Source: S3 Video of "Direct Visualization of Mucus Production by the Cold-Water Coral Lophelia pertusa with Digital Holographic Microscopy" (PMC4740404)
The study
The authors keep living fragments of the cold-water coral Lophelia pertusa in flow-through seawater chambers (about 7.5 °C), expose them to suspended particles, live Artemia nauplii or air, and image polyps and any released material without stains by digital holographic microscopy.

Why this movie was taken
It belongs to the suspended-particle exposure and shows the tentacles of one polyp after activated charcoal (average grain about 30 µm) was added gently with a pipette near the coral. Single grey-scale panel, no fluorescent marker; red LED light, 4x objective, field of view about 1.6 x 1.6 mm. In such images the opaque polyp is dark and the surrounding seawater light. Whether this is the hologram or the derived light-intensity image is not stated. Captured at 1 frame per second, played at 2x speed; many file frames are repeats (about 25 distinct). No clock or scale bar is visible in the frames supplied, and the time since particle addition is not given.

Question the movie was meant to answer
How do particles behave at and near the tentacle surface, and do they move in any consistent direction?

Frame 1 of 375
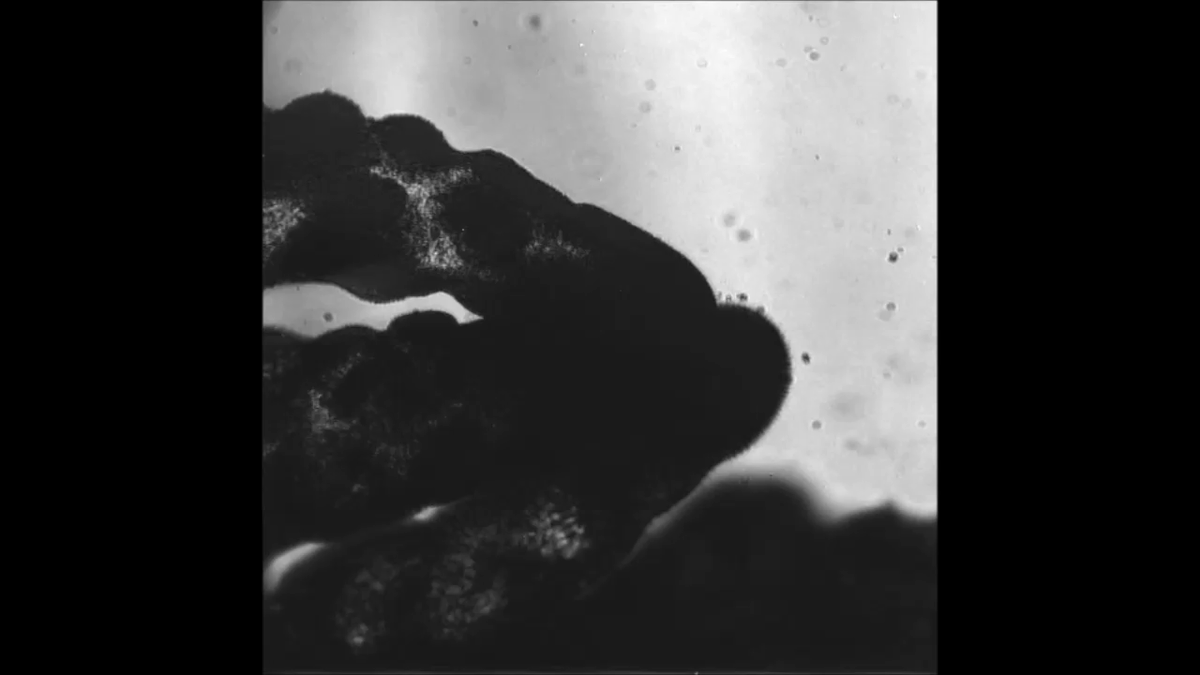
These are tentacles of a *Lophelia pertusa* polyp, the hollow, muscular arms it uses to catch food in dark, cold water, where it lives without photosynthetic symbionts. In corals generally, the tentacle's outer epithelium carries cilia, mucus-secreting cells and stinging cells, many of them clustered in wart-like batteries and in a knob at the tip. Mucus can trap grains, while beating cilia can carry them along the surface, toward the mouth as food or off the tentacle as waste. Inedible charcoal tests this handling: do grains stick, drift with the water, or travel one way along the epithelium?

At the start, the tentacles are extended enough to bring one blunt tip into open water. The bumps along their flanks are probably stinging-cell batteries, thick enough to block light, while speckled patches between them transmit some through thinner tissue. A fine bristly fringe on the tip suggests cilia, perhaps with the sensory hairs of stinging cells. A few grains sit at or just above the epithelium where the tip meets the neighbouring contour, another lies just off the tip, and others are scattered in the water. Mucus is not evident, though unstained clear mucus could be missed, and one frame cannot distinguish held grains from passing ones.

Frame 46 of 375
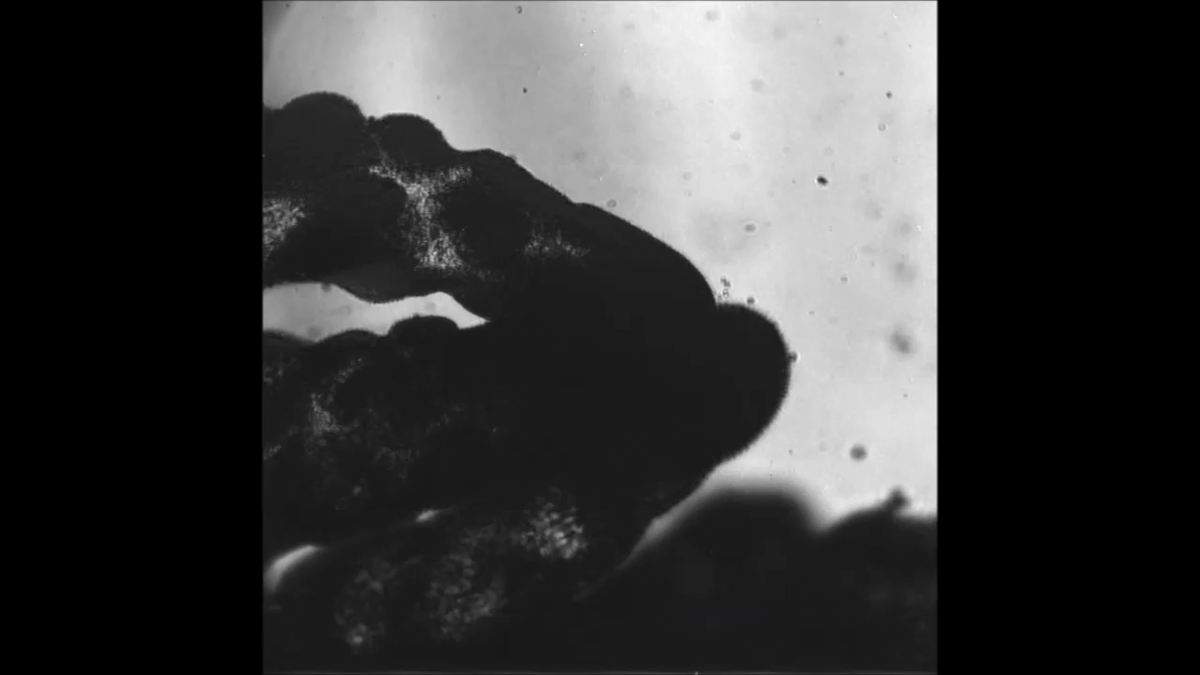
The focal tentacle holds almost still while grains move past it at two speeds; its relatives do not, since the out-of-focus neighbour beneath the tip sinks roughly 35 µm and the gap beside the tentacle begins to widen. In the water just off the epithelium, what looks like a single dark grain goes from beside the tip, past the junction with the neighbouring contour and along the flank, covering roughly 0.3 mm per captured frame (about one second). At the surface, grains creep the same way: one rounds the tip at about 17 µm per second and another slides along its shoulder toward the junction at about 10 µm per second. Since the tip is not bending, cilia or the passing water must supply the motion; the shared direction alone cannot separate them.

The slow grains are probably held back by mucus or by the bristly fringe. At the junction, a few grains persist, but their low row becomes a small stack reaching away from the epithelium. Their staying together suggests a clear mucus strand being drawn outward, although no strand is visible.

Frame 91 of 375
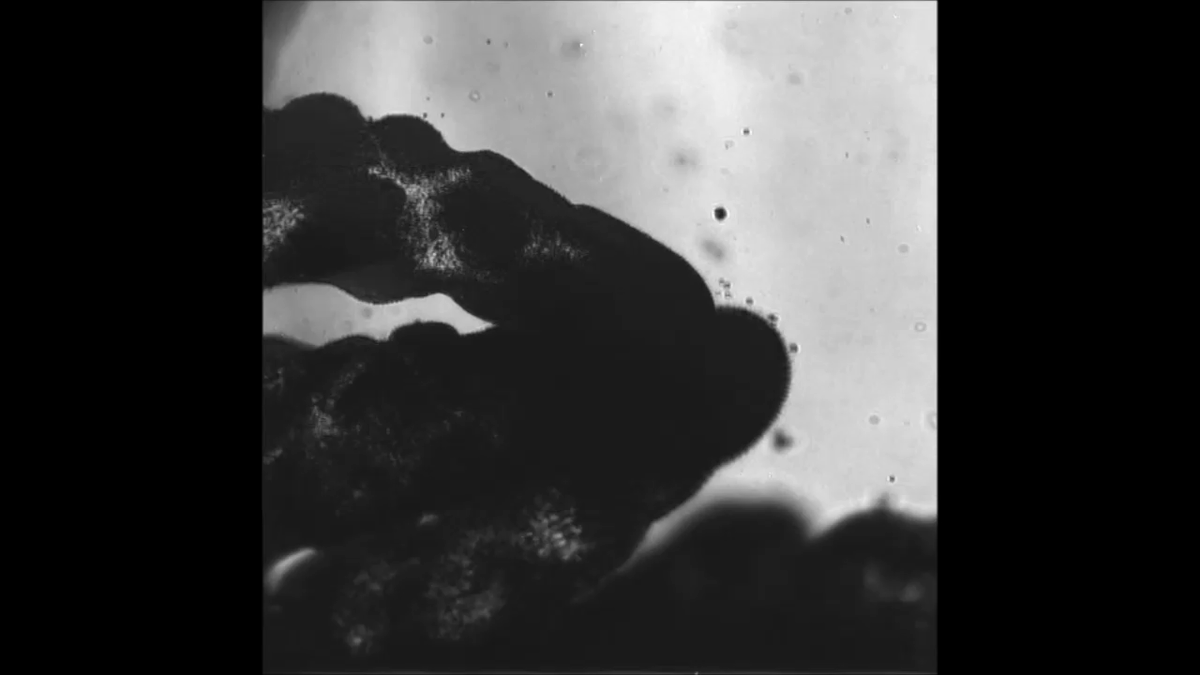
The tentacle is now catching grains and holding them while the water streams past. A grain or small cluster newly lodges on the tip's shoulder, then shifts only slightly toward the junction. The grain on the tip's leading edge keeps creeping the same way, about 30 µm along the epithelium in three captured frames. Nearby, dark grains in the water travel roughly 0.1–0.2 mm per frame from the tip side toward the flank.

The small stack at the junction reaches about 60 µm from the epithelium, yet neither moves nor grows. Slow water near the surface could delay grains, but a stationary stack in moving water points to a tether, probably clear mucus. My earlier idea that it was being drawn outward gains no support here; the strand may already be anchored.

Because grains well away from the surface share the direction, passing current could drive the surface creep. Cilia could equally move the slow surface grains, but their beating is not resolved. The tip barely changes shape, so muscular bending is not clearing it, although the tentacle alongside continues to draw slowly away and widen the gap between them.

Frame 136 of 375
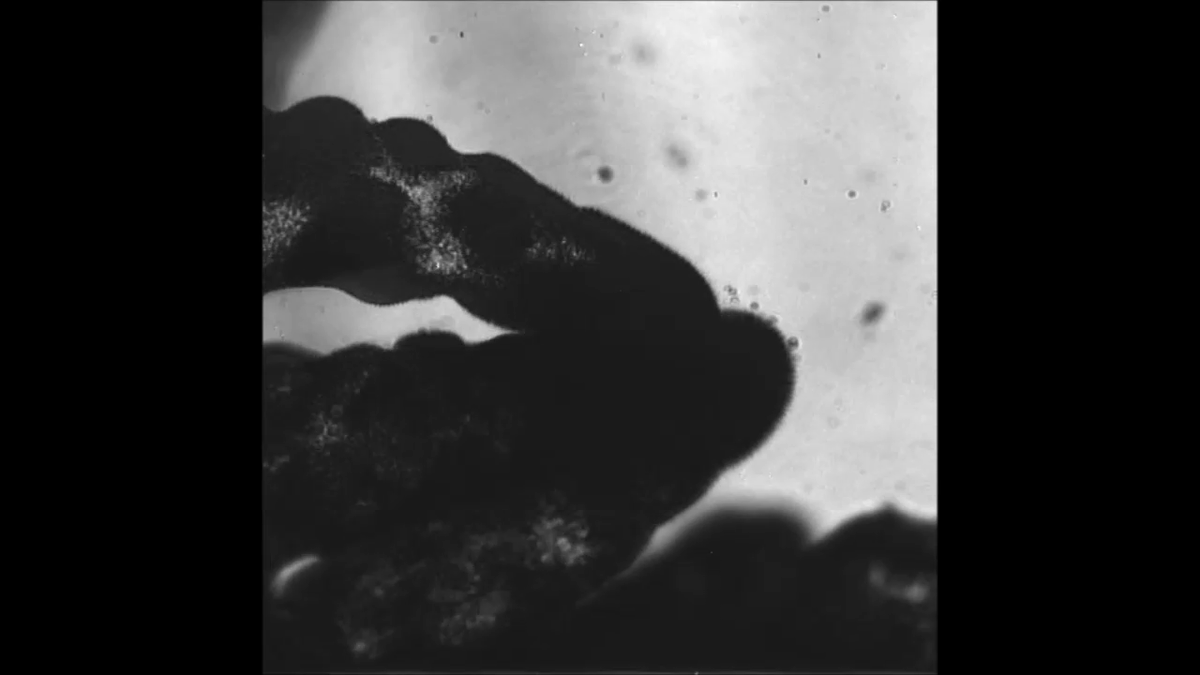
The tentacle keeps its grains through a change in the water around it and a jolt of the whole scene, which is the best evidence so far for a real attachment. At first, suspended grains still stream from the tip toward the flank; one slows from roughly 0.13 mm per captured frame to about 0.04 mm. In the last step, an out-of-focus grain farther off stops heading baseward and turns outward, and what looks like a single grain beside the tip moves about 0.15 mm outward. So the passing water has no fixed direction.

In that same last step the tissue in view shifts together, by 10–17 µm, as if the polyp or its mount were nudged; this is not one tentacle bending. The shoulder and leading-edge grains travel with it, and the junction stack follows while leaning slightly tipward, without dispersing, as grains on a soft tether, probably clear mucus, would. That favours adhesion over mere shelter in slow water.

Slower changes continue underneath. The leading-edge grain advances only about 10 µm toward the junction, so any ciliary transport is weak here. The adjacent tentacle draws farther away, and the shadow of another grows in beyond the flank, so the polyp is gradually rearranging its tentacles.

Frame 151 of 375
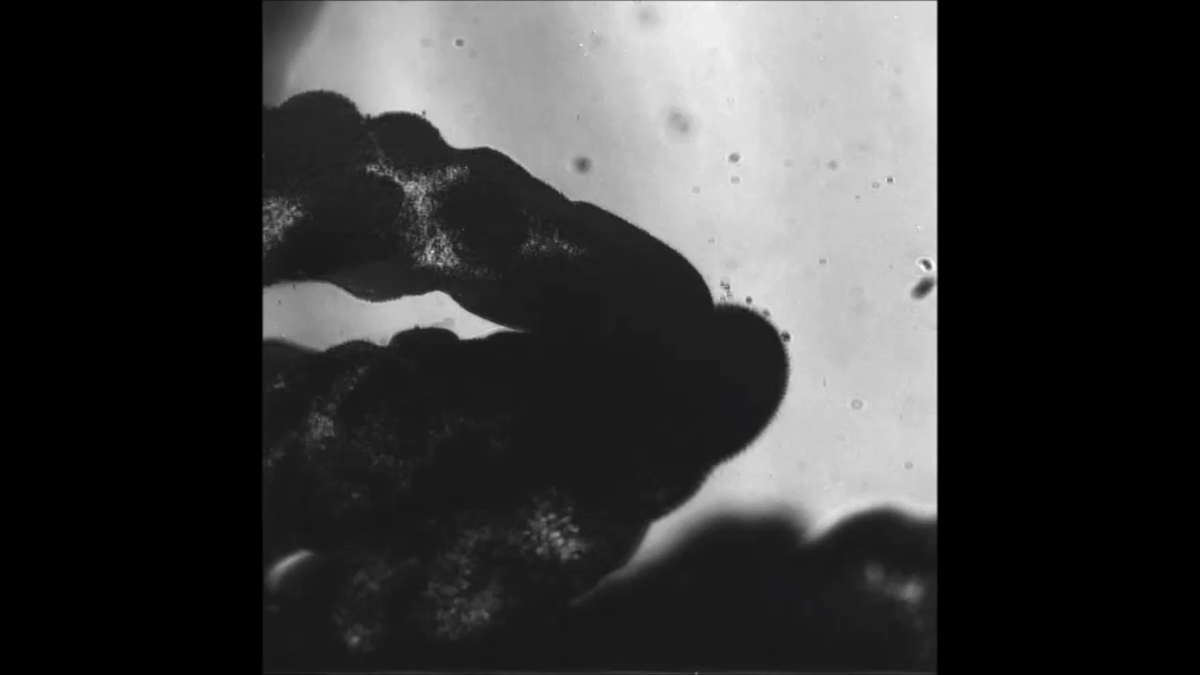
The tentacles swing back together by about 12–18 µm, undoing the last jolt, and the focal tip carries its grains with it. Several parts of the polyp reverse by similar amounts, so a nudge to the whole polyp or its mount, or a surge of water, is likelier than one tentacle bending.

The shoulder grain stays near its place on the epithelium, and the junction stack follows with little change in shape. Surviving shifts in opposite directions strengthens the case for adhesion, probably by clear mucus.

The leading-edge grain does more than ride along. It gains roughly 10 µm on the tissue in this step, and with the tip back within a few micrometres of where it stood before the jolt, the grain sits about 20 µm farther toward the junction. A slow creep along the surface is therefore continuing although the water no longer streams that way.

Free grains move several times faster and in different directions: judging by appearance, one beyond the tip travels about 0.13 mm outward, while another beside the flank drifts about 0.05 mm baseward. The water is diverging or eddying around the tentacle, not carrying everything along one path.

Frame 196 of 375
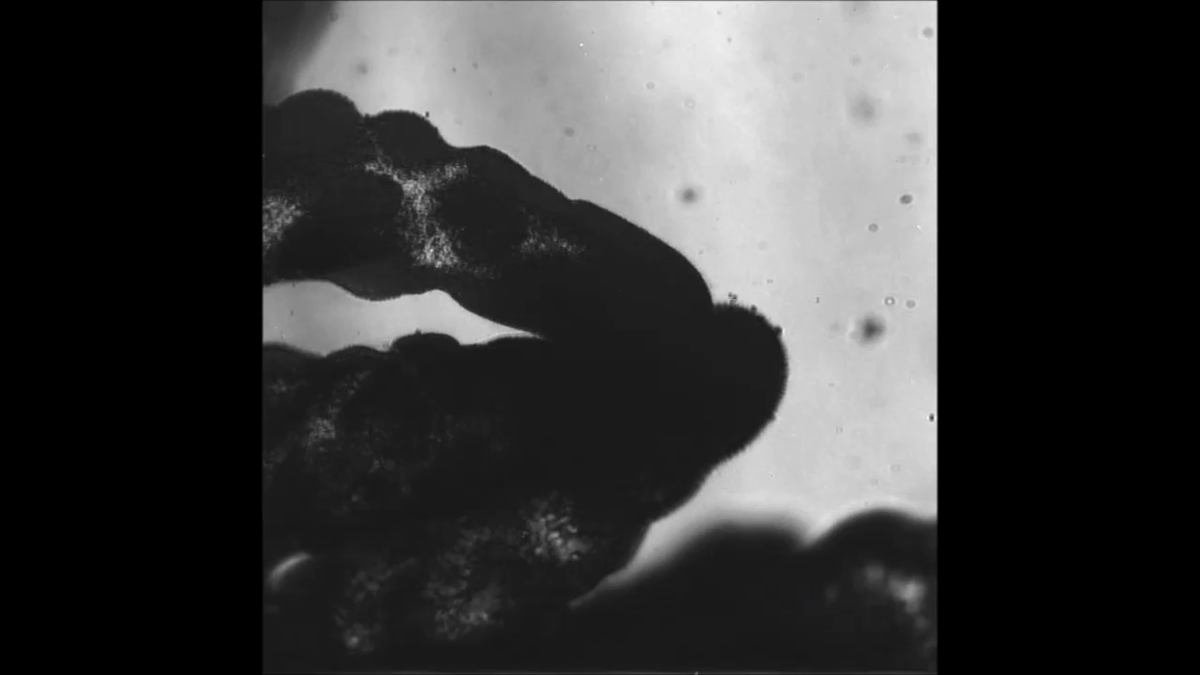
The tip's epithelium may be moving a grain itself: the leading-edge grain creeps another 20 µm or so toward the junction and settles into the fringe, while the nearby water flows the other way. This grain has kept the same heading since the start, covering about 0.11 mm around the tip in 13 s, whichever way the water ran. Free grains along the flank now travel tipward at roughly 0.05–0.17 mm per captured frame, and a defocused particle that briefly overlaps the shoulder moves outward at about 0.1 mm per frame, passing at another depth rather than being caught. The tip barely moves and its fringe stays put, so current or bending cannot easily explain the creep. Beating cilia, or a shortening mucus strand, are likelier, and this weakens my earlier view that the current could drive the surface motion.

The grains standing off the surface behave differently. The junction stack leans tipward and sinks about 30 µm without dispersing, as a soft tether bent downstream would, and a shoulder grain slips about 20 µm tipward while it settles. Captured grains therefore move in opposing directions, with no single conveyor evident.

A small dark speck appears on the tip's other side at the end, but whether it is attached is unclear. The adjacent tentacle keeps drawing away, slowly widening the gap.

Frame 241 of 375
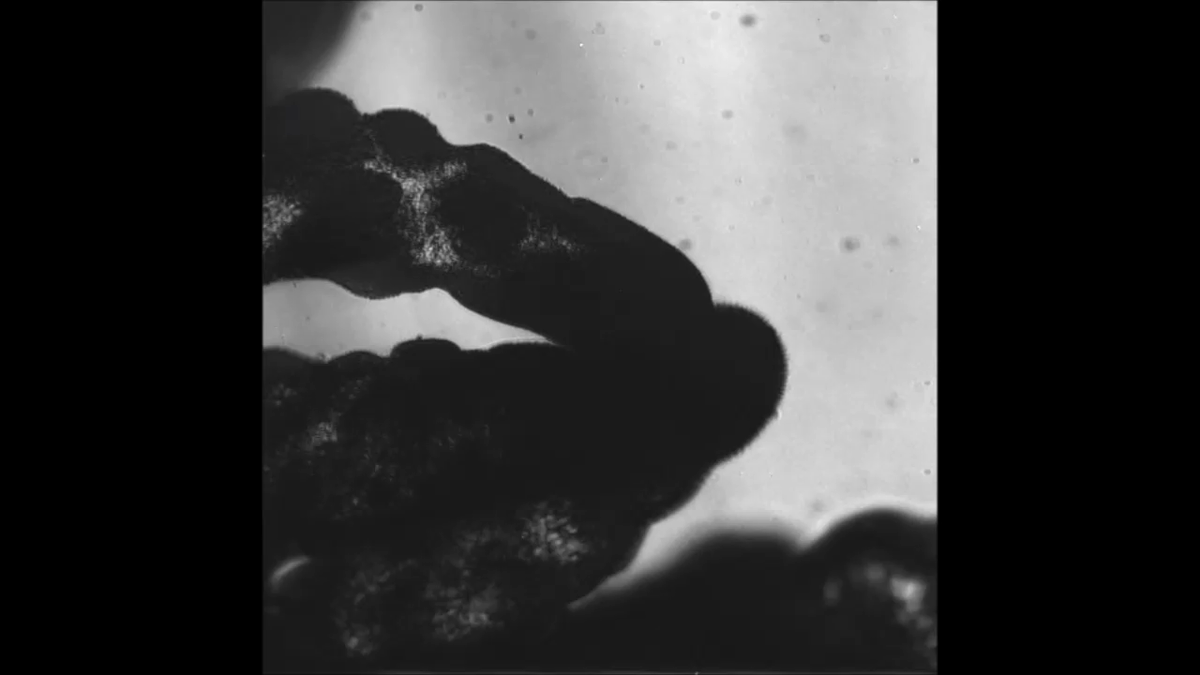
The tentacle tip loses its visible load within about three captured frames, but the grains sink out of profile rather than being seen to leave. The junction stack flattens tipward, and the shoulder and leading-edge grains, which had stood 15–20 µm off the epithelium, flatten almost where they are until only low bumps remain; by the end the outline is smooth apart from its bristly fringe. The leading-edge grain stops creeping as it goes.

Several processes could do this. A strand of mucus could contract, or a tipward current could press the grains against the tissue. Cilia could carry them onto the opaque face, or a slight roll of the tip could hide them. The water does strengthen: what looks like a single defocused particle travels outward at about 0.2–0.25 mm per captured frame. Yet no departing clump is caught, so shear need not have pulled the grains off, and the earlier case for adhesion is not overturned. The tip hardly moves, so vigorous bending did not shake them loose, although the adjacent tentacle continues to draw away.

The change is patchy. A grain on a flank bump also fades in place, and free grains nearby drift tipward, yet one on the neighbouring tentacle's bump stays, as does the speck on the tip's other side.

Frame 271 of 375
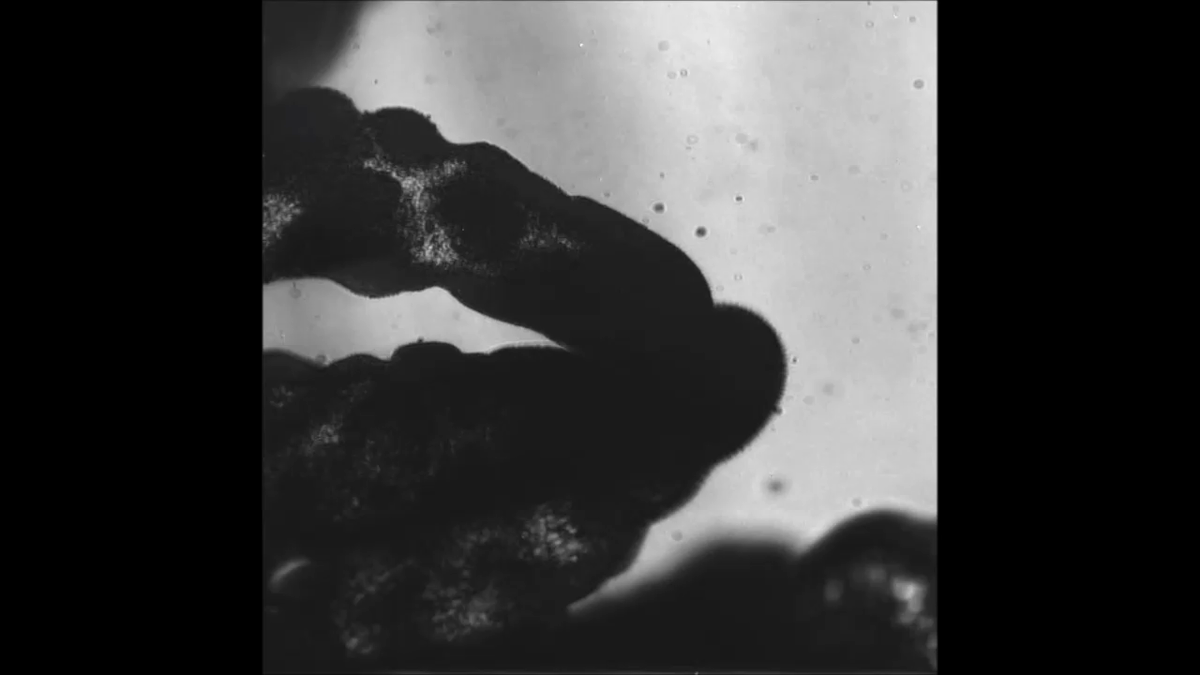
The tentacle tip stays clear for two more captured frames, with no cleared grains re-emerging where the load had been. That fits removal by the current, though grains pressed into the surface or carried onto the opaque face would also stay hidden. On the upper-flank bump where a grain had just faded, a speck shows again at almost the same spot, lower against the tissue. So fading from the outline does not prove loss. The focal tip scarcely moves, while the tentacle alongside draws about 10 µm farther away; the slow opening of the gap continues.

The water is now running more uniformly tipward, opposite to its direction early on. What looks like one dark grain covers about 0.2 mm per captured frame along the upper flank, and a defocused particle beyond the tip continues outward at about 0.14 mm. Such flow would stretch or shear any weakly anchored mucus and limit recapture.

Holding still varies from place to place. The grain on the neighbouring tentacle's bump stays put, probably stuck in mucus or fringe. The speck on the tip's other side has crept about 20 µm toward the apex since it appeared. That is the same sense around the tip as the earlier leading-edge grain, though outward-moving water might push it too. One grain hangs about 20 µm off the tip, not yet shown to be captured.

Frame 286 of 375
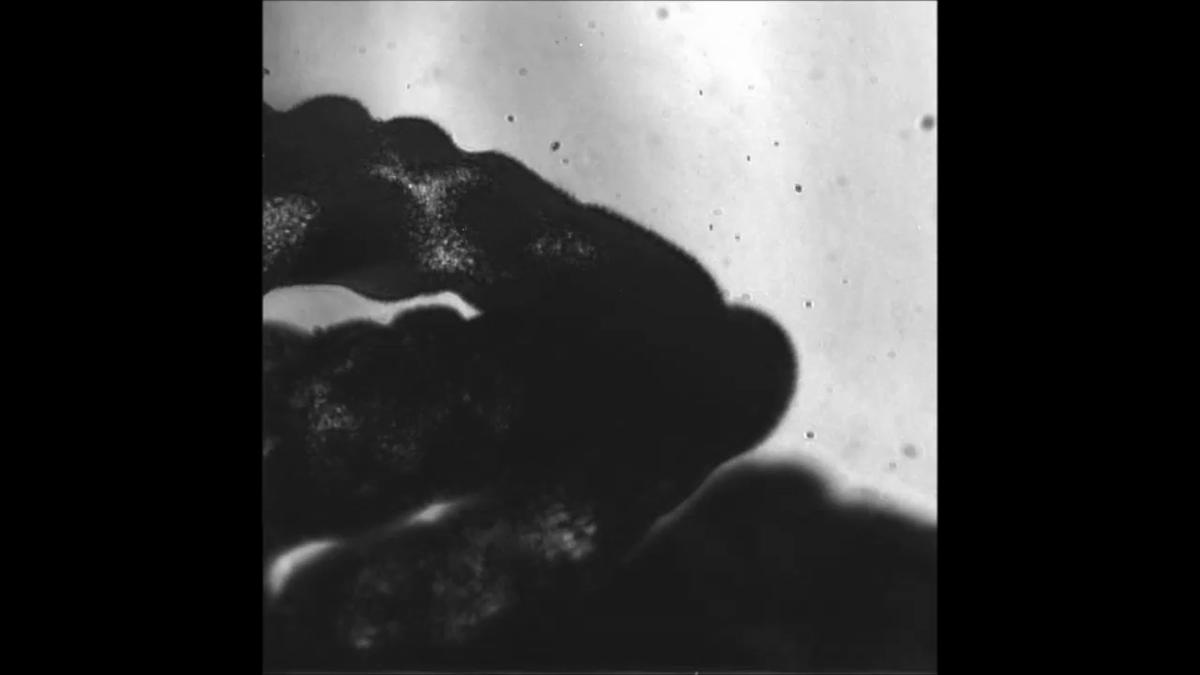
The tentacles appear in a new arrangement within one captured frame, but this is probably a break in the recording and not a movement of the polyp. The out-of-focus neighbour below the tip stands about 0.13 mm higher, the tentacle under the flank about 85 µm higher, the one at the upper edge is gone and the focal tip is about 25 µm farther out. Every free grain has changed too. The whole picture changes about eight times as much as in a typical one-second step and over three times as much as in the largest earlier one.

The direction of the jump matters. Since the first frame the adjacent tentacle has drawn steadily away, widening the gap more than twofold over 18 s; here the gap is slightly narrower than at the very start. The posture resembles the first frame more than any later one, and the background brightness has also returned to its starting level. The simplest reading is that this stretch was recorded before the movie's opening frame. A sudden contraction of several tentacles or a surge of water could move tissue this fast, but would have to undo the entire slow drift at once.

The speck on the tip's other side and the grain on the neighbour's bump are not visible. If the order is broken, they had simply not arrived yet, so their absence is no evidence of shedding, and no muscular response to charcoal can be claimed.

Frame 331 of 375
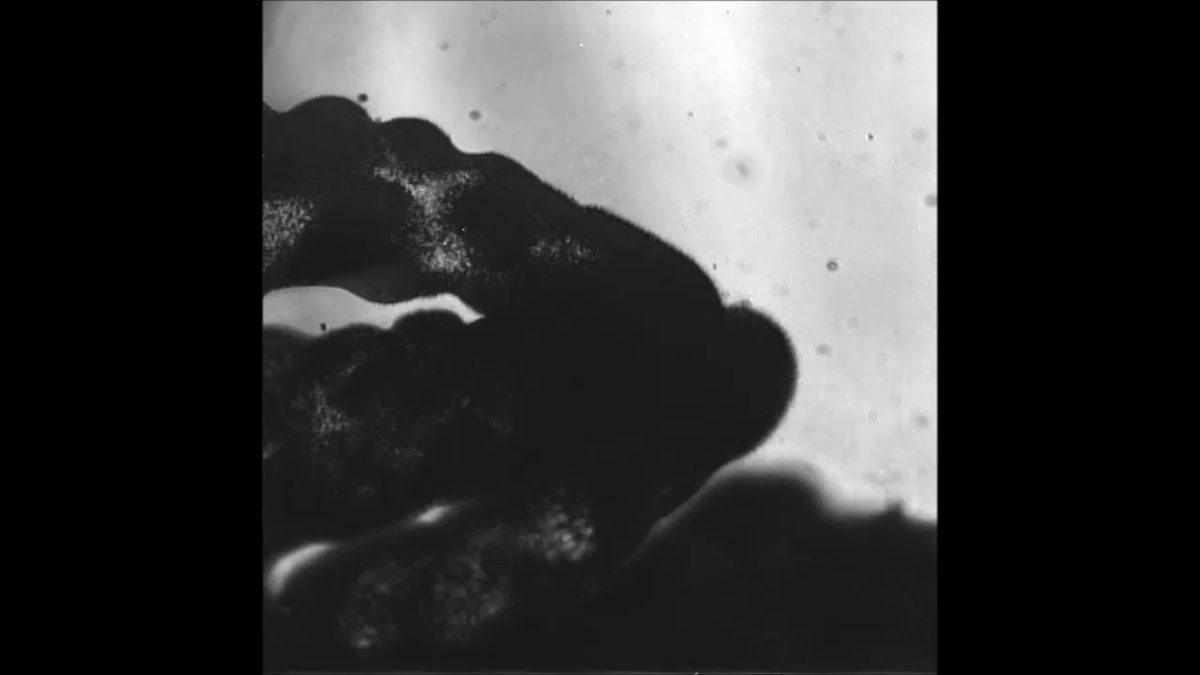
The tentacles keep their posture and begin to collect grains on a nearly clean tip. The focal tip shifts only a few micrometres. A few grains build up at the junction and on the adjoining shoulder, the same place that held the load in the movie's opening frame. Another reaches an upper-flank bump, touches it and then stands just off it, and one stays on a bump in the gap between two tentacles. The junction is probably a sheltered pocket where slow water helps mucus or fringe catch grains; new adhesion is not yet proven.

The slow rearrangement seen in the rest of the movie is already under way: the neighbour below the tip sinks and the gap beside the focal tentacle widens slightly, both continuing toward the opening frame's posture. This supports reading the stretch as earlier footage, so it probably shows first loading, not refilling after clearance.

What look like single grains rise past the tip at about 70 µm per captured frame and run baseward along the upper flank at 60–90 µm, in the same direction as in the opening seconds. With the order in doubt, this is no evidence that the current reversed again. Grains collect under baseward flow, but no grain clearly rides a ciliary conveyor.

